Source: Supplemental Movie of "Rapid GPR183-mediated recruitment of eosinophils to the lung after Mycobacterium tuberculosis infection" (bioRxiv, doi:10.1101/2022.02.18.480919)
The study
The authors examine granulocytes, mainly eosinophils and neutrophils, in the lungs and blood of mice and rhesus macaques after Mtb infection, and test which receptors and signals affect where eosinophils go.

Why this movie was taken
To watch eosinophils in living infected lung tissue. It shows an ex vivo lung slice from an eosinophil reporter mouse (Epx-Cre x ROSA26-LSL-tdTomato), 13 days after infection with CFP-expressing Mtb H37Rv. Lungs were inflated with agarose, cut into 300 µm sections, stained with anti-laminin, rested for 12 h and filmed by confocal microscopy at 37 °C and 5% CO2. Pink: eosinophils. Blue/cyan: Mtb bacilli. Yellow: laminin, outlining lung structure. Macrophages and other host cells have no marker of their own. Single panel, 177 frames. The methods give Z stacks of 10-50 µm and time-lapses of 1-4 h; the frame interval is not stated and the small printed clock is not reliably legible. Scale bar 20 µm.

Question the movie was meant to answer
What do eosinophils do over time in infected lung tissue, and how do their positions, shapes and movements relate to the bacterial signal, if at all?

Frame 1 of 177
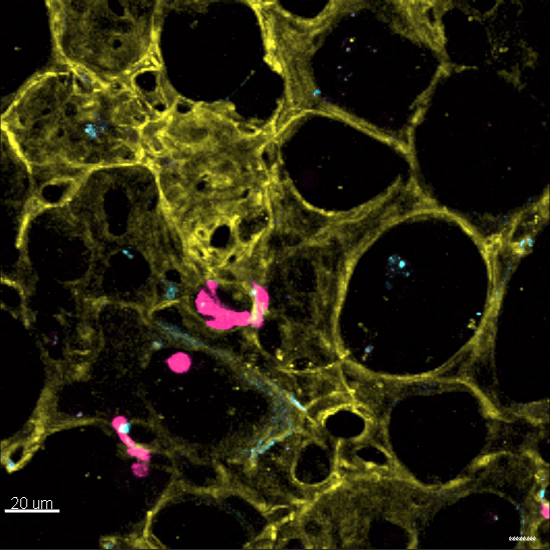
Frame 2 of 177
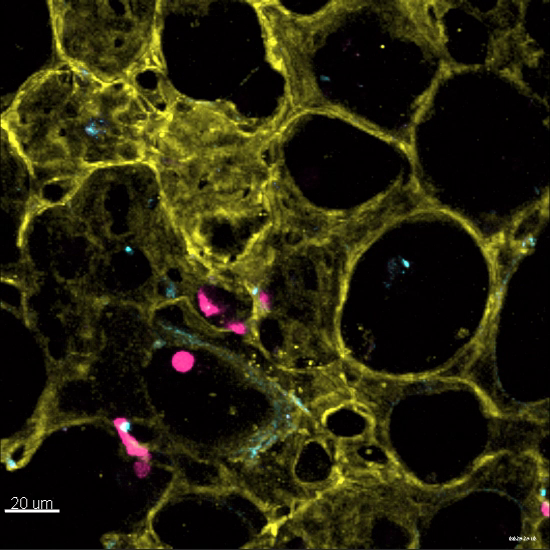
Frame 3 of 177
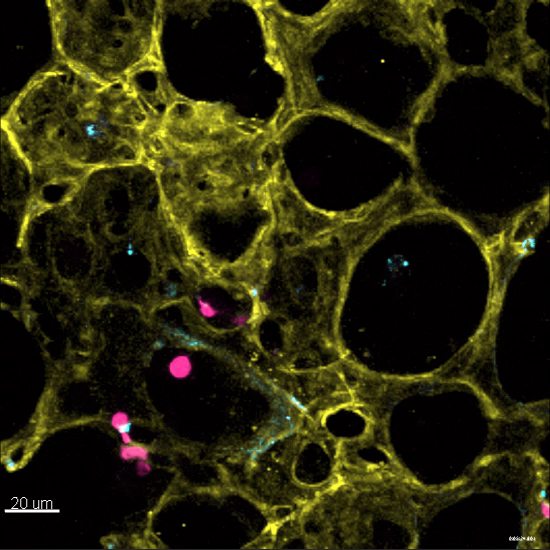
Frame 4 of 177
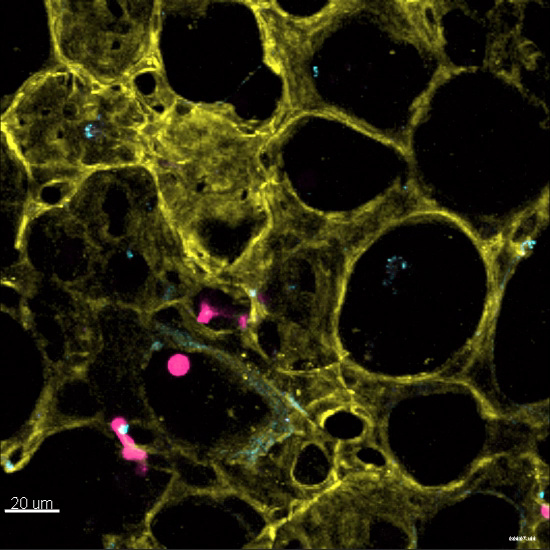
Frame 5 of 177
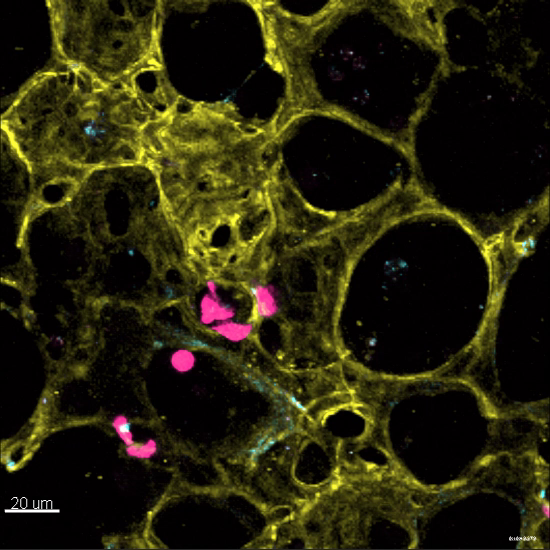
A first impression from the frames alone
One eosinophil probably carries a CFP-bright spot for hours and across a septum. Frames: a small CFP-bright spot lies inside this cell's outline in many in-focus frames (26, 36, 71, 111, 116), leaves the bounded space with it (111-121), stays with it while branched (146-161), and is at the base of its trailing process at 177 after crossing. Inference: firm attachment or uptake, so an eosinophil could move bacteria or bacterial remnants between airspaces. The last crossing is the strongest part. Continuity at 126-136, when the cell is almost out of view, is weaker.

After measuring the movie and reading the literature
Eosinophil carries a bright, bacteria-channel spot through lung tissue
In one tuberculosis-infected mouse lung slice, one eosinophil drags a small bright spot about 25 µm past a tissue band in the last half hour; whether the spot is a bacterium or a naturally glowing granule is undecided, and an 8-minute gap earlier means one or two cells could be involved.

The question was whether one eosinophil carries a CFP-channel spot for hours and across a septum. Two things must be said first. The tests that would prove it (z views, spectra, an uninfected slice, viability) cannot be run on this single compressed movie, and the one colour test available leans against a clean CFP signal: on the thin process the spot is whitish, with more pink and yellow than the clean cyan fibre nearby, and closer to whitish particles drifting in the airspaces.

The spot itself is real. A measure demanding both green and blue above saturated pink finds it in 89 of 109 frames where enough of the cell is in view. It blinks because focus swings every 12 minutes; the enlarged clock gives 162 s per frame and 7.9 h in all. In 471 other eosinophil cell-frames, which are repeated views of uncounted individuals, the measure finds nothing comparable except in a cell on a fixed cyan deposit, which shows that it works. The spot moves with the cell, least tightly during its exit from the bounded space, while the lumen's cyan fibre stays put.

The last crossing is the strongest part, and it is one event in one cell. In 7 of 13 frames between 165 and 177 the spot can be placed; it travels about 25 µm in 32 minutes. At 168-170 it sits on a thin trailing process while the body is already in the lower airspace, and by 173-177 it is at the base of a process. A stationary object seen through the cell would not do that. The crossing is seen in the image plane only; passage through the septum in depth is untested.

One cell throughout is not established. At 121 the spot is in a right-hand lobe; at 124 a spot lies at the edge of a separate left body, beside a fixed cyan cluster that this body encircles. An internal shift of 9 µm in 8 minutes, a second cell, or a new particle would all fit. The spans safe from this gap are about 5.4 h (1-121) and 2.4 h (124-177).

Over saturated pink the spot's colour does match the known deposit, so CFP material remains slightly favoured, at about 50%. Uptake versus attachment and viability are unknown.

The paper prints what appears to be this cell, spot inside, in Fig. 2E and reports 0.15% Mtb-positive eosinophils. Ingestion of mycobacteria by eosinophils is long known. What is left as new is one tracked carriage event: a modest lead for the raw stacks.

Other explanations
Identity of the spot:
1. Autofluorescent granule or ingested debris in the eosinophil (about 38%). For: whitish, with extra pink and yellow components, nearer the whitish airspace particles than the clean fibre; the paper's gate labels eosinophils autofluorescent-positive. Against: no match in the control cell-frames. Spectral data or an uninfected slice would decide.
2. Bacterium in or on an unlabelled cell held by the eosinophil (about 7%). Unlabelled cells are invisible; the ring at 124-125 around the static cluster suggests that eosinophils here can wrap other objects.
3. Chance z overlap with a stationary particle (under 3%). Against: 25 µm of joint movement.
4. Display saturation or focus artefact (under 2%). Against: equally saturated cells show no spot; blinking follows the focus cycle.
Continuity, separate question:
5. Two eosinophils with two spots, or a particle newly taken from the cluster at 122-124 (about 40%). For: separate lobes at 121 and 124, the new position adjoins the cluster, and the joined lobes reach about 860-900 px at 129 and 134. Against: 9 µm in 8 min is feasible within a cell; the right lobe has no spot afterwards; lobes rejoin at 129.

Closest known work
Nearest: the source preprint (10.1101/2022.02.18.480919, opened): same movie, contact and rare Mtb-positive eosinophils, the spot in one still. Left as new: following the spot over time and its 25 µm move across the projected septum (one event).
PMC6868031 (opened): review; in mice eosinophils are attracted to live mycobacteria and phagocytose them (citing Castro 1991). Same: uptake. Differs: no live tracking or transport in the passages read.
PMC258127 (Castro 1991; attempted, not available): known only through PMC6868031.
PMC8850437 (opened): Mtb-driven movement of alveolar macrophages into the interstitium with dissemination. Same: a leukocyte changing lung compartment in Mtb infection. Differs: macrophages, flow cytometry.
PMC9239178 (opened): H37Rv spreads from alveolar macrophages to recruited myeloid cells and neutrophils. Differs: no eosinophil subset in the passages read; cell-to-cell spread, not carriage.
Ten searches showed no paper on an eosinophil moving mycobacteria between airspaces; they cover titles and abstracts of open papers only.

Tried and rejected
Linear RGB unmixing to name the spot CFP or autofluorescence: result leans against clean CFP but cannot decide, because pink is saturated, LUT hues are estimated and compression probably blurs colour. First blue-only spot search: dominated by the cell at the fixed deposit, replaced by a test needing G and B. Automatic pick at 168 was wrong (206,344) and replaced by (206,321). Picks at 166, 167, 171, 172, 175, 176 discarded as weak. Alveolar cluster as a pure-CFP colour reference: too few usable pixels. Fading: none seen. Drift: about 10 px in x over the movie, less than the final move. No duplicated frames.

